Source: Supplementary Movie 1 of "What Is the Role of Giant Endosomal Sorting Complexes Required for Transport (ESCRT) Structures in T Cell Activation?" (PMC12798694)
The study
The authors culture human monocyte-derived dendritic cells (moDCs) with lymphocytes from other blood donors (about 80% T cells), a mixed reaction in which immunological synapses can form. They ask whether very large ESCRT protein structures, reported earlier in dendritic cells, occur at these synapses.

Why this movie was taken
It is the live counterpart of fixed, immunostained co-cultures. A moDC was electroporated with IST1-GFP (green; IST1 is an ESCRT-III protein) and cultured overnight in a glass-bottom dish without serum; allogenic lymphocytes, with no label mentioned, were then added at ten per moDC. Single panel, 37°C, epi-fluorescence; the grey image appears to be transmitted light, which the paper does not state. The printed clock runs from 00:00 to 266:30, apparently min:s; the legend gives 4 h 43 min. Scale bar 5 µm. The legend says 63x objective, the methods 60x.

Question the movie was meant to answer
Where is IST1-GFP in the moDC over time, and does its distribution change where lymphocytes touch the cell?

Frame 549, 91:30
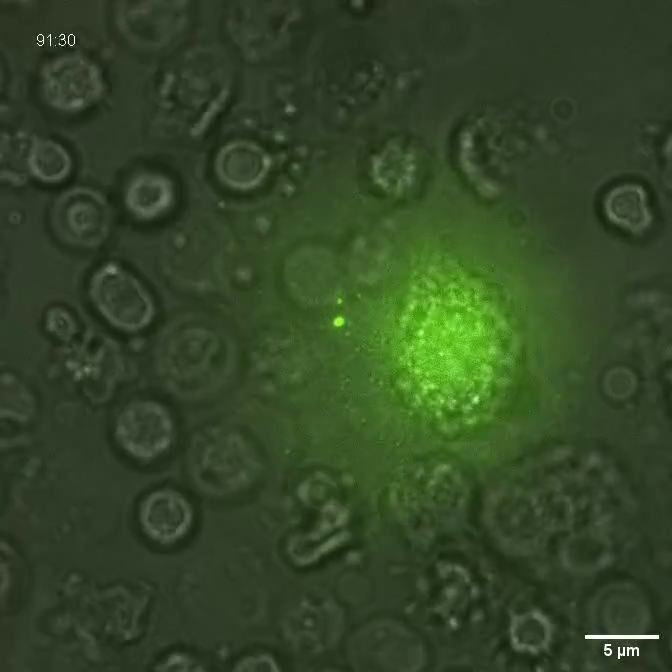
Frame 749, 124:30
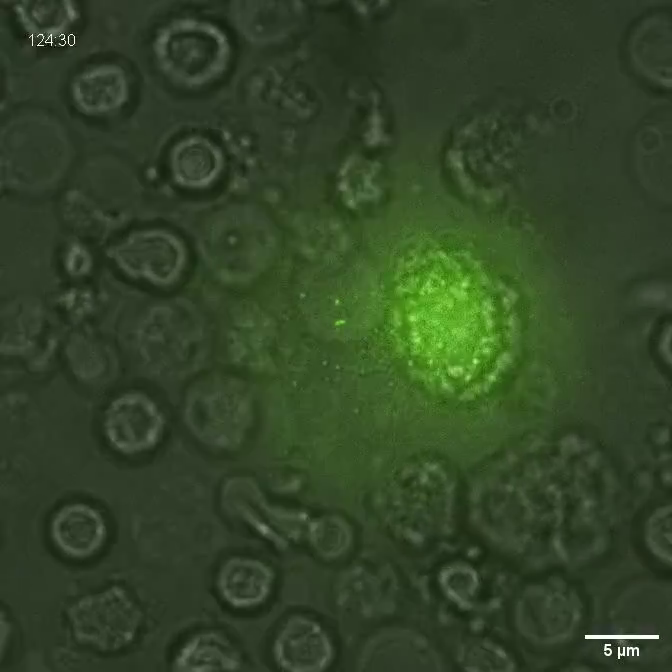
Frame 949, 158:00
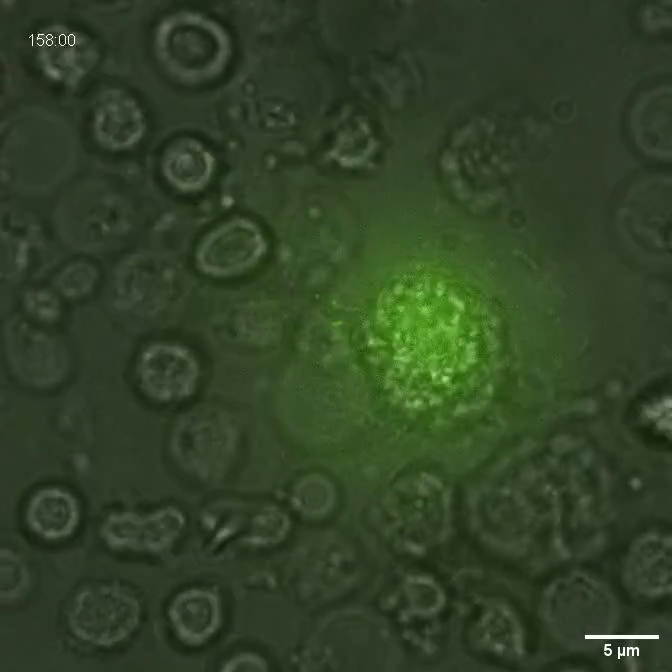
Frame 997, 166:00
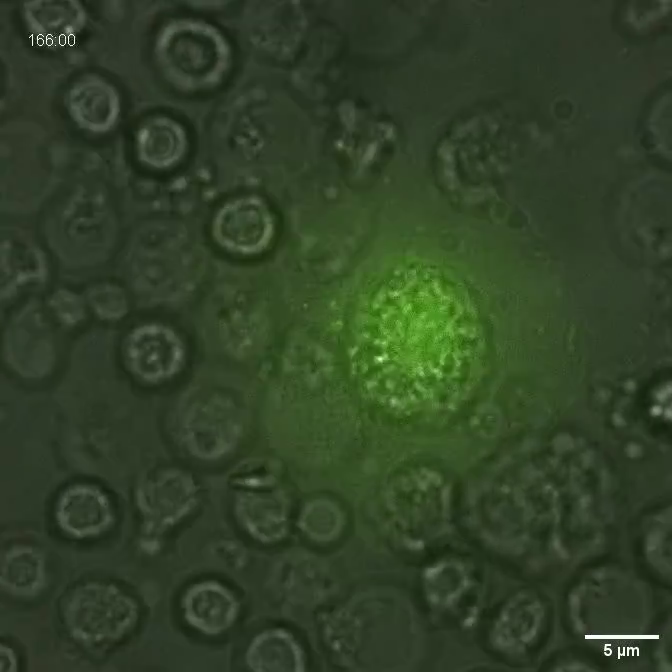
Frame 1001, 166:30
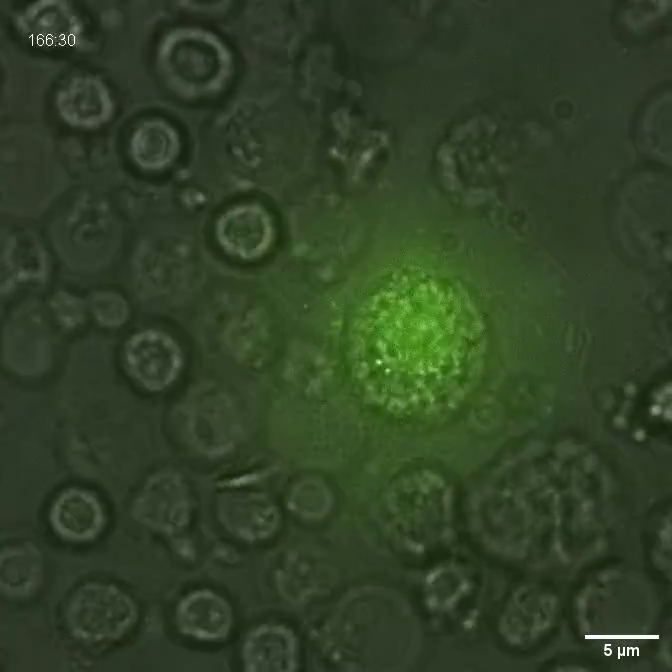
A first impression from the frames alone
An IST1-GFP focus grows in place, becomes a rod within minutes, and survives lysis of its cell. Seen: no focus is evident at 76:00. A focus rises from about 78:00 and brightens without travelling until about 96:30. By 101:30 it has lost about two-thirds of its signal and become a thin rod. A spot of the same orientation, at the expected place once the scene jump is counted, remains after the soluble IST1-GFP has gone. Known: IST1 can coat membrane tubules, and overexpressed ESCRT-III proteins can aggregate. Inference: it could be an endosome drawn into a coated tubule, a giant ESCRT-III assembly on the adherent membrane, an aggregate, or a migrasome-like swelling left behind the retracting body. Growth in place behind a moving body, followed by sudden loss, would fit the last option, but no retraction fibre is resolved. A focus change may contribute, because the tiny neighbour also dims.

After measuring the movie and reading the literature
ESCRT spot swells, thins to rod, outlasts cell
In one dendritic cell, one fixed spot of the membrane-shaping protein IST1 grew for about 18 minutes, shrank over about 7-10 minutes to a thin rod holding roughly a third of its peak signal, and was still in place about 20 minutes after the cell burst.

What is untested comes first: this file cannot show what the rod is made of, whether it is fixed to the glass, or why it formed. There is one event, in one of two persistent foci in the thin region examined, in one cell.

The event itself is real. Behind the displaced body of an IST1-GFP dendritic cell, a site with no signal lights up at 78 min and brightens until 96 min, within about two pixels of where it began. Over the next 7-10 min it thins. A tail appears on one side, the bright part slides along the same axis, and a narrow rod remains with roughly a third of the peak signal. The peak is clipped, but an area measure that clipping does not affect also rises from 0 to 94 pixels and falls to 24.

A neighbouring spot 20 pixels away does not rise, so focus change cannot explain the growth. It does become 20-30% dimmer afterwards, so focus or bleaching may account for a small part of the fall.

Rod and neighbour also survive rupture. Their spacing is (3.8, 19.7) pixels before the field jump, (3.4, 20.4) as the cell bursts and (4.0, 20.5) later, with the rod's tilt kept. Pairs as bright occur in no more directions than the true pair itself accounts for. One intermediate average is poor, and after 210 min the pair is not recovered, so survival is secure for about 20 min after lysis, not to the end of the movie.

Most of this is expected. The same laboratory reported that IST1 structures in these cells on serum-free glass form within minutes, stay still for hours, survive phototoxic death and are left behind. The source paper says this movie shows such structures on glass and that the cell dies. The rod is best read as a small member of that family, although it is shorter than the published worms.

What I did not find described is the swelling and its collapse into a rod; passages I read call the structures highly immobile. Shedding of membrane, release of IST1, a trapped endosome or an aggregate remain possible.

I tested one tempting cause. A disc-like lymphocyte reaches the focus about when it peaks. But growth began while the disc was far off, and when it returned at 105-108 min the focus did not regrow. Contact is therefore not supported as the trigger, though the circle fit is rough.

No other movie exists. Raw channels, TIRF, membrane and integrin markers, a GFP-only control and more cells are needed.

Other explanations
1. Global focus change or drift as the whole cause: about 3%. The neighbour did not rise. Its later 20-30% dimming means focus or bleaching contributes to part of the fall.

2. A filament or tubule tipping from end-on to flat: about 8%. Fits round-to-rod; does not explain growth from zero or loss of total signal. No z-stack, so local tilt is not directly tested.

3. An endosome or lysosome trapped against the glass, becoming an IST1-coated tubule: about 15%. IST1 acts at endosomal tubules (abstract). Against: immobility and survival in place after rupture.

4. Overexpression aggregate: about 13%. Fits persistence after lysis. Against: most of the signal is lost within 10 min with thinning. No GFP-only control.

5. Migrasome-like swelling on a retraction fibre: about 6%. Fits growth behind a displaced body. Against: no fibre resolved and diffuse green haze surrounds the site. Overlaps with shedding in the best explanation.

6. Lymphocyte contact as trigger (modifier, about 4%, lowered after testing): a disc-like cell is about 47 px away at frames 499-511 while the focus already grows, reaches the site at about 571-577 (gap about 0), and withdraws to about 31 px by 607. It returns to a gap of 1 to -6 px at 631-649 and the focus does not regrow. The neighbour lies under the disc and does not change. The circle fit is erratic (scores 4-9, several false fits).

7. Post-lysis spot is an unrelated granule: about 5% to frame 1261 (pair test); undecided after that.

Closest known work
Nearest, opened in passages: PMC10200693. Same laboratory, IST1-GFP in moDCs, serum-free glass. Same: formation within minutes (Video 5), immobility for about 3 h (Video 6), persistence after phototoxic death (Video 7), structures left behind with membrane. Left as new: a late-forming focus that swells, loses most of its signal and resolves into a rod, n = 1. I read passages, not the whole paper, and could not watch its videos, so the same change may be visible there.

PMC12798694 (source, opened): mentions the structures in this movie, not their dynamics.

Abstract or opening only, not opened: PMC9303997 (CHMP1B and IST1 coat and constrict membrane tubes); PMC5412567 (IST1 and spastin in endosomal tubule fission); PMC9950420 (two-stage migrasome growth); PMC13762749 (transient focal versus persistent ESCRT-III at wounds, C. elegans).

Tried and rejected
Lymphocyte contact as trigger: tested and not supported; growth began before contact, and renewed contact gave no regrowth. Pairing after frame 1261: failed, so the claim of survival was shortened. Green-minus-red: blocky from chroma compression, not used for shape. Whole-field registration across the frame 1003 jump: failed (correlation about 0.06) and local objects disagreed, so pair spacing was used. Whole-movie search for other foci: mostly granules of the body; only the small region and window of a check gives a usable count, 1 of 2. The bright spot at 00:00 was seen but not measured. Printed scale: lymphocytes measure about 4 um across the dark ring, below the usual 6-7 um, so um values are nominal. The a check script failed for memory and was replaced by a check.

